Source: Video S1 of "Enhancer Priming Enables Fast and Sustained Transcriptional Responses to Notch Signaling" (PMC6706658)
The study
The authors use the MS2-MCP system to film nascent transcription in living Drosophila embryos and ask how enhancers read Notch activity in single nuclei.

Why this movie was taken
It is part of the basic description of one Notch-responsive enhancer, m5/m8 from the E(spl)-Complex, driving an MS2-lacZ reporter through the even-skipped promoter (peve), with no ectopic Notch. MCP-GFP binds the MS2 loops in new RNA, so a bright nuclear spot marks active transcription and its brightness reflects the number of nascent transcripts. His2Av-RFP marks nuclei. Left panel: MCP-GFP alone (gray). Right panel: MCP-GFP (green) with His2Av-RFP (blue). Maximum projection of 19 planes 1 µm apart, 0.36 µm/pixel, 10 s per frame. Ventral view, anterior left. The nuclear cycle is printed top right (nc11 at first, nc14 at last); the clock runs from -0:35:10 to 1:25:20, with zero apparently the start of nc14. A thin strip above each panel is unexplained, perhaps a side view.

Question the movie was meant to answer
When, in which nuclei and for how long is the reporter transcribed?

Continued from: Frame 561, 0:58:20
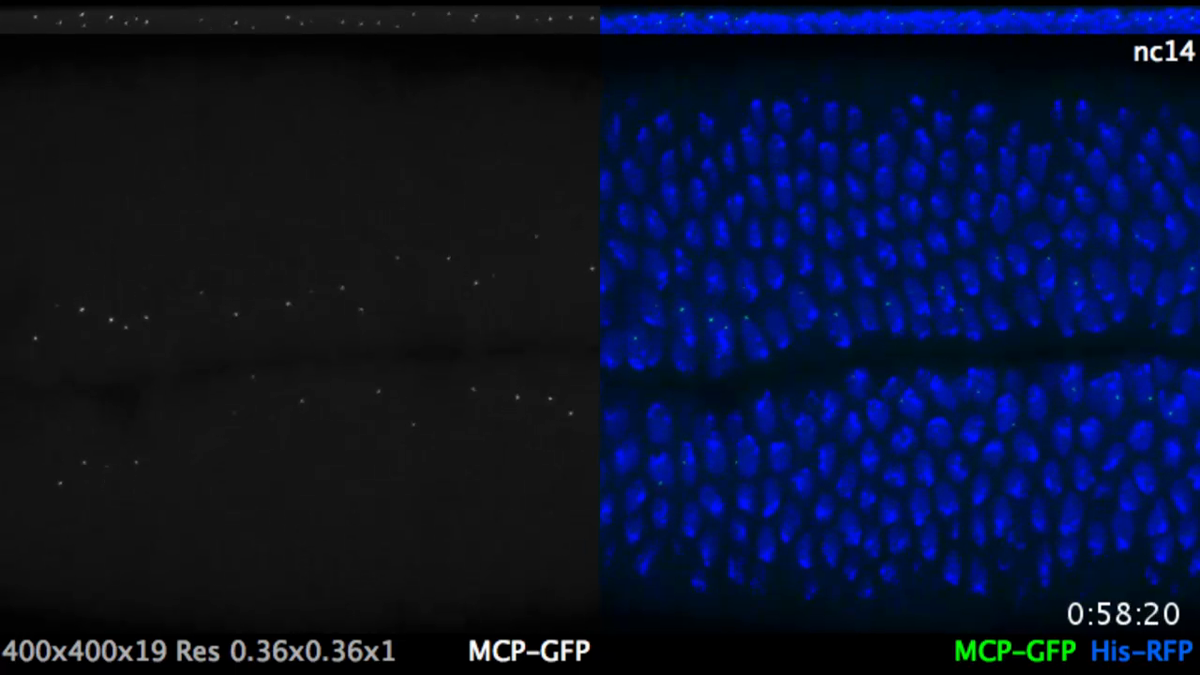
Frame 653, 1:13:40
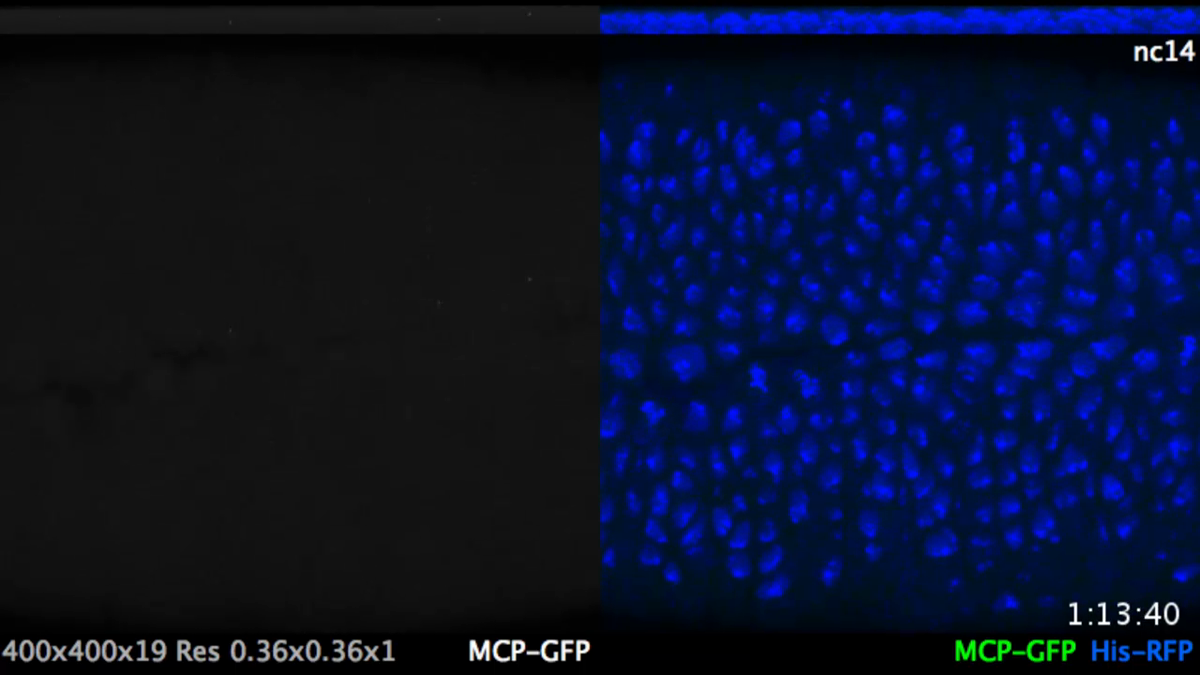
The embryo finishes closing its ventral seam while m5/m8 transcription shuts down in both rows. At 1:01:00 both rows still carry MCP-GFP spots and have drawn closer to the midline. The spots then thin and dim, the partner row nearly empty by 1:08:20 and the first row lasting slightly longer. Now about three faint spots remain on the first row's line, so activity lasted roughly half an hour overall. Several first-row nuclei stayed on almost continuously for 20 to 34 minutes, so the row's duration reflects sustained firing in single nuclei, not relays of brief ones. Nuclei beside the seam stay visible as their spots vanish, so tilting out of depth cannot explain most of this loss, and the partner row's earlier decline probably included real switching off. MCP-GFP background falls only slightly, so bleaching is an unlikely cause; falling Delta–Notch input, lost co-activators or repression are possible.

Several nuclei lining the seam become larger and lumpier, and from about 1:13:00 three anterior ones have condensed into compact, ragged chromatin. They are probably mesectoderm entering its next division, which could also silence transcription, although most spots were already gone. Flank nuclei lose their regular ranks, perhaps through germband-extension rearrangements.

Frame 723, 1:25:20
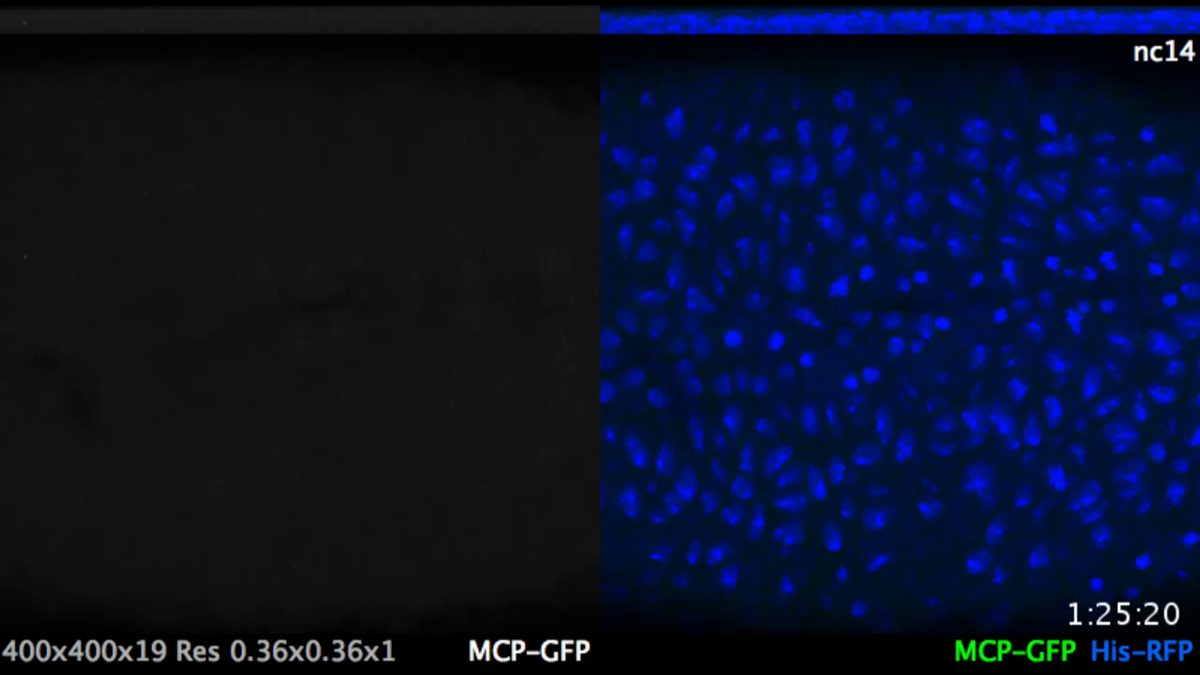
The midline cells now divide, probably the mesectoderm entering its first post-blastoderm mitosis. The ragged anterior figures line up like metaphase plates by 1:15:00 and split at about 1:16:20. More of the large, lumpy nuclei beside the seam then condense, and by 1:25:20 many have given way to small, round, bright nuclei, several in pairs roughly 5–10 µm apart, as expected of recent daughters. Cells divide individually over several minutes, starting more anteriorly, with a few posterior figures still irregular. This supports the approaching division suggested at 1:13:40. In other work, such local nc14 mitoses follow patterned String/Cdc25 expression, and the ventral midline mesectoderm forms one of these domains, mitotic domain 14 [PMC9262390].

m5/m8 is essentially silent, with no MCP-GFP row. Most spots were lost before these divisions, so mitotic condensation cannot be the main cause of the shutdown. A few isolated dots, most of them well off the seam, flicker on for a minute or two, so spots can still be detected and the daughters' silence is probably real, though they are only minutes old.

Flank nuclei stay irregularly arranged, many elongated obliquely, consistent with continuing tissue rearrangement; a few also condense.

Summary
The syncytial embryo completes the nc11, nc12 and nc13 mitoses as its nuclei multiply in a shared cytoplasm, each division sweeping from posterior to anterior. m5/m8 fires in every one of these interphases, in about a quarter of nuclei in nc11, nearly half in nc12 (peak -0:21:30) and a third in nc13 (peak -0:12:10). Active nuclei are scattered but rare along one lateral margin, and all fall silent by nc13 mitosis. In nc14 the nuclei lengthen, probably during cellularization, while the reporter stays almost silent until about 0:27:30. After a few brief dots, a row of active nuclei builds from about 0:37:30. As the ventral furrow internalises the mesoderm (from about 0:42:10), a partner row appears on the opposite flank by 0:47:30–0:50:00, and from about 0:52 closure brings both toward the midline while spots brighten about 1.7-fold. This placement fits mesectoderm receiving Delta from mesoderm; from other work, cleaved NICD with Su(H) would then switch on the enhancer. Activity fades after about 1:01:00 and is nearly gone by 1:13:40. Midline cells divide from about 1:13:00–1:16:20, and their daughters show no activity by 1:25:20.

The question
The movie answers most of the question. It clearly shows where patterned transcription occurs: one row on each side of the furrow, identified as mesectoderm by position (0:46:30, first row; 0:50:00–0:58:20, both rows). Timing is good for the first row: isolated dots from 0:27:30, a row from 0:37:30, and about three spots left at 1:13:40. The partner row's onset is unknown because it probably rolled into view. Followed singly, nine first-row nuclei stay on for 20–34 minutes with few gaps, so transcription is sustained; before nc14 a spot usually lasts 2–4 minutes. Fine bursting cannot be read from such dim spots. Nor does the movie itself show that Notch drives this activity; in one of the same paper's films with ectopic NICD, an extra stripe of activity appears by about 0:16–0:23, when this embryo is silent.

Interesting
Early firing in a broad domain: nuclei transcribe in nc11–nc13, mostly away from one lateral margin, yet early nc14 is nearly silent. Dorsal or Twist may act briefly before Notch. I am sure of the activity and its uneven spread, unsure of its cause. Filming reporters lacking Dorsal/Twist or Su(H) sites, and the promoter without the enhancer, would test this.

Brightening at invagination: spots already on strengthen within about three minutes of furrow closure starting. In other work the rise follows invagination and also occurs with supplied NICD [PMC9183233], so it may act on the nucleus rather than the receptor. I am confident of the timing, not the mechanism. Delay or block furrowing and measure the same nuclei.

Shutdown before division: most spots vanish before the midline cells visibly condense, while nuclei beside the seam stay in view. Signalling loss, repression or early cell-cycle preparation could explain this. I am confident of the order at population level, less so per cell. Track single nuclei in *string* mutants and supply sustained NICD.

